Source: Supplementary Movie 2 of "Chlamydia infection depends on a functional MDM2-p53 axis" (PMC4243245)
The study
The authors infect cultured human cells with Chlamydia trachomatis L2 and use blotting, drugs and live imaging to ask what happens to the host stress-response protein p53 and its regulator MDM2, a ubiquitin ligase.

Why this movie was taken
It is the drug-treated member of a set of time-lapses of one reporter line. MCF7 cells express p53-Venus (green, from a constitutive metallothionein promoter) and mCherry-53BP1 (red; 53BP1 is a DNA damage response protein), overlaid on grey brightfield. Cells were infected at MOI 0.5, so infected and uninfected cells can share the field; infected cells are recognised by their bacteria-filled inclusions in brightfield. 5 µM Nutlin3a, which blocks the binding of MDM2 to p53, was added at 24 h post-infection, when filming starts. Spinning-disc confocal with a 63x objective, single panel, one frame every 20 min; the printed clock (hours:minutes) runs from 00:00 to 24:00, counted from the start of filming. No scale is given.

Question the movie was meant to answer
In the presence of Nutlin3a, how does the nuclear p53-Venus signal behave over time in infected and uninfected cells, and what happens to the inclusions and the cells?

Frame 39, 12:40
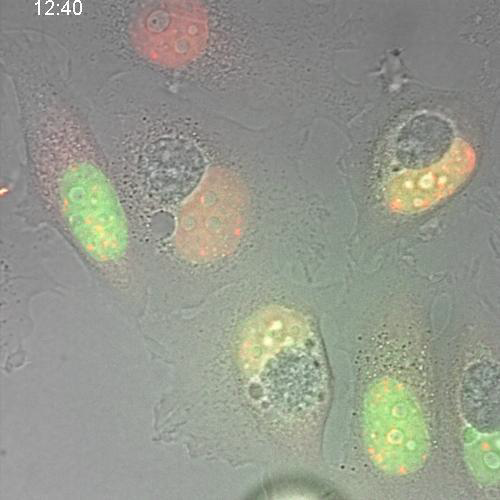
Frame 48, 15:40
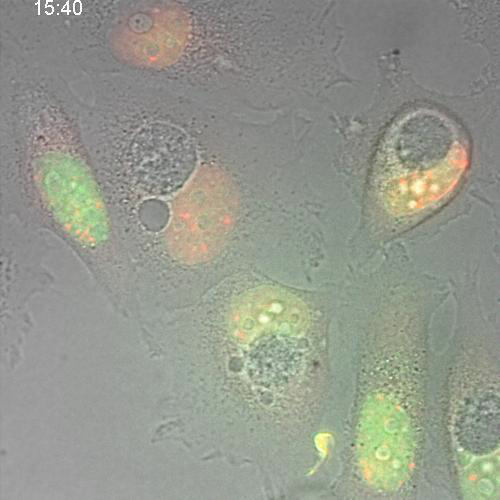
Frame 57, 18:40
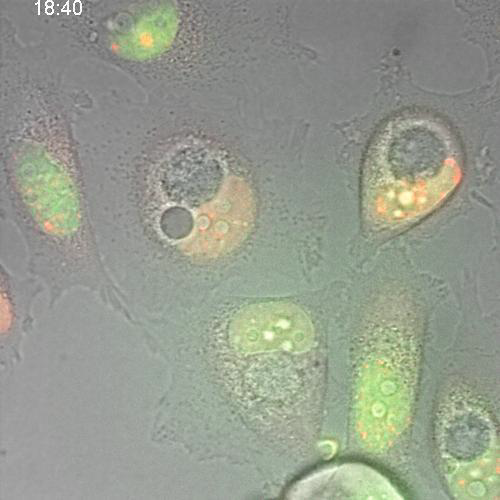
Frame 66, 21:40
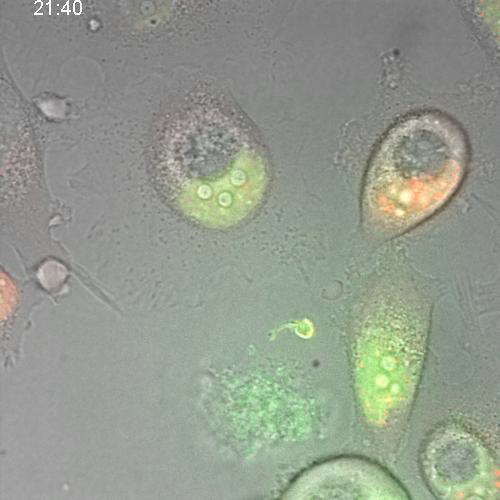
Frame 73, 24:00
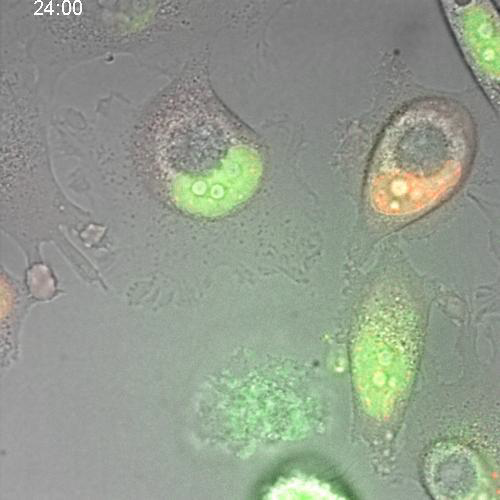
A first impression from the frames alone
A vacuole lasting about 11 h vanishes within about 20 min; the inclusion then looks larger and p53 begins its clear rise. Seen: the smooth, bacteria-free vacuole is still full-sized at 19:40 and 20:00 and gone at 20:20. The nucleus stays intact. The inclusion, which looked narrow at 19:40, appears rounder and wider at 20:20, and nuclear p53-Venus then climbs to dominate by 21:40. Inference: the vacuole may have fused with the inclusion or discharged to the outside. Either could relieve compression of the nucleus or change host stress signalling just as p53 rebounds. Earlier notes treated the loss only as collapse or discharge. One cell, and a focus change could alter the apparent inclusion size.

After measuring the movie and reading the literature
A vacuole vanishes and the Chlamydia compartment widens
In one drug-treated infected cell, a clear vacuole that had grown for about 11 hours beside the bacterial compartment disappeared between two frames while that compartment looked wider; whether the two merged is untested, and the p53 rise that followed looks like an ordinary pulse.

Everything about mechanism here rests on one cell and is untested: there is no membrane marker, fluid tracer or z-stack. What is seen is clear. The infected cell left of centre carries, besides its granular inclusion, a smooth round vacuole with no visible bacteria. It starts as dark droplets between nucleus and inclusion at about 7-8.5 h of filming, grows to a fitted radius of 17 pixels, and is full-sized at 20:00. At 20:20 it is gone and is not seen again. Nucleoli in the same cell are equally sharp before and after, so drift out of focus is unlikely.

The inclusion also looks wider, but its history matters. From 16:20 to 19:20 the cell rounds up and inclusion area falls from about 3675 to 2304 pixels; at the disappearance it jumps from 2379 to 3406, then declines. The "narrow" inclusion was the end of a shrinkage. Two details suggest merging: the gained area nearly equals the vacuole's area while the cell outline does not shrink, and for one frame the side facing the lost vacuole is unusually smooth (texture ratio 0.54 against 0.83-1.18 in 17 other frames). Other measurements speak against it. Volumes do not balance if both bodies were spheres; the summed area was not constant earlier; the outline scatters by up to 12%; the smooth patch could be overlying nucleus. In the chloramphenicol movie, a vacuole in an infected cell never merged, and one in a cell with no visible inclusion shrank over about three frames. Merging and discharge or collapse are about equally likely.

The p53 link is weak. The focal cell's p53 turns upward within a frame of the loss (breakpoint f61.5) with no matching red rise. But it had been drifting up since f50, a vacuole-free cell rebounds from f48, and a vacuole-free neighbour begins a smaller rise at the same moment. Of three vacuole losses found, only one was followed by a p53 rise, although the two negatives were followed for only about four frames. Spontaneous asynchronous pulses are the stated behaviour of this line, and the paper counts one or two pulses in most infected cells under Nutlin3a. Published mechanical work links confinement, not relief, to p53. A coincidental pulse is the best reading.

The passages, legends and Figs 1-3 examined do not mention the vacuole. Fusion between bacteria-filled inclusions early in infection is known; late merging with an apparently empty vacuole would be a modest extension. Imaging inclusion membrane and fluid-phase dextran every minute or two would settle it.

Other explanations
1. Discharge outside or rapid collapse, with the inclusion re-expanding into freed space: about 42%. For: the inclusion had been shrinking for hours as the cell rounded, so recovery is plausible; a similar vacuole in an inclusion-free cell does collapse. Against: no loss of cell outline, no intermediate size (Movie 3 showed them), and no prediction of the smooth patch. At 20-min spacing, intermediates could be missed.
2. Vacuole left the focal plane: under 5%. Nucleoli equally focused; not seen again in 12 frames.
3. Inclusion widening is only a changed optical section or cell shape, whatever happened to the vacuole: about 20% as sole cause. Nucleolar focus unchanged, but the cell outline did change.
4. p53 rise caused by vacuole loss or relief of nuclear compression: about 8%. 1 of 3 losses, nucleus still indented afterwards, p53 drifting up from f50. Published work links confinement and nuclear rupture, not relief, to p53 activation (PMC10427377).
5. A shared upstream stress (rounding from about f54-56, phototoxicity, neighbour lysis about f58): about 12%. The simultaneous rise in the lower-right cell fits, and the authors note photodamage sensitivity under Nutlin3a.

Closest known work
Nearest opened: PMC3750546 (opened by keyword), live imaging of homotypic fusion of bacteria-filled C. trachomatis inclusions, IncA-dependent, near the centrosome, about 12-14 h p.i. Same: a compartment merging with the inclusion. Left as new, if fusion were shown: the partner looks empty and the time is about 44 h p.i.
PMC4243245 (source; keyword passages read): p53 pulses in infected cells under Nutlin3a; no vacuole event found.
PMC10427377 (opened by keyword): tight confinement and nuclear envelope rupture activate p53; not relief, not infection.
PMC3218058 (opened by keyword): model of spontaneous asynchronous p53 pulses, reported to agree with experiments; accounts for the p53 part.
PMC3720611 (not opened, abstract opening only): IncA takes part in homotypic fusion and inhibits endocytic SNARE-mediated fusion.
PMC9203271 (not opened, abstract opening only): macropinosome shrinkage by ion efflux; relevant to collapse.

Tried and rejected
Global colour-threshold nuclear tracking failed on green haze and was replaced by local Otsu with contours checked by eye. The Movie 3 nuclear track is unreliable after about f35 and was not used beyond that. The f1 focal contour is clipped; the top nucleus is partly cut by the frame edge; the left and top tracks are invalid once those nuclei leave or fade (about f60-66). Texture in 45-degree bins was noisy and was repeated with centre jitter. Defocus of the vacuole was tested and rejected. Volume balance assuming spheres was tested and came out against simple fusion. Green saturation (at most 2.5% of pixels, early frames) does not affect f50-73. Not done: inclusion area across the second infected cell's vacuole loss, and a systematic count of all vacuoles in all movies.

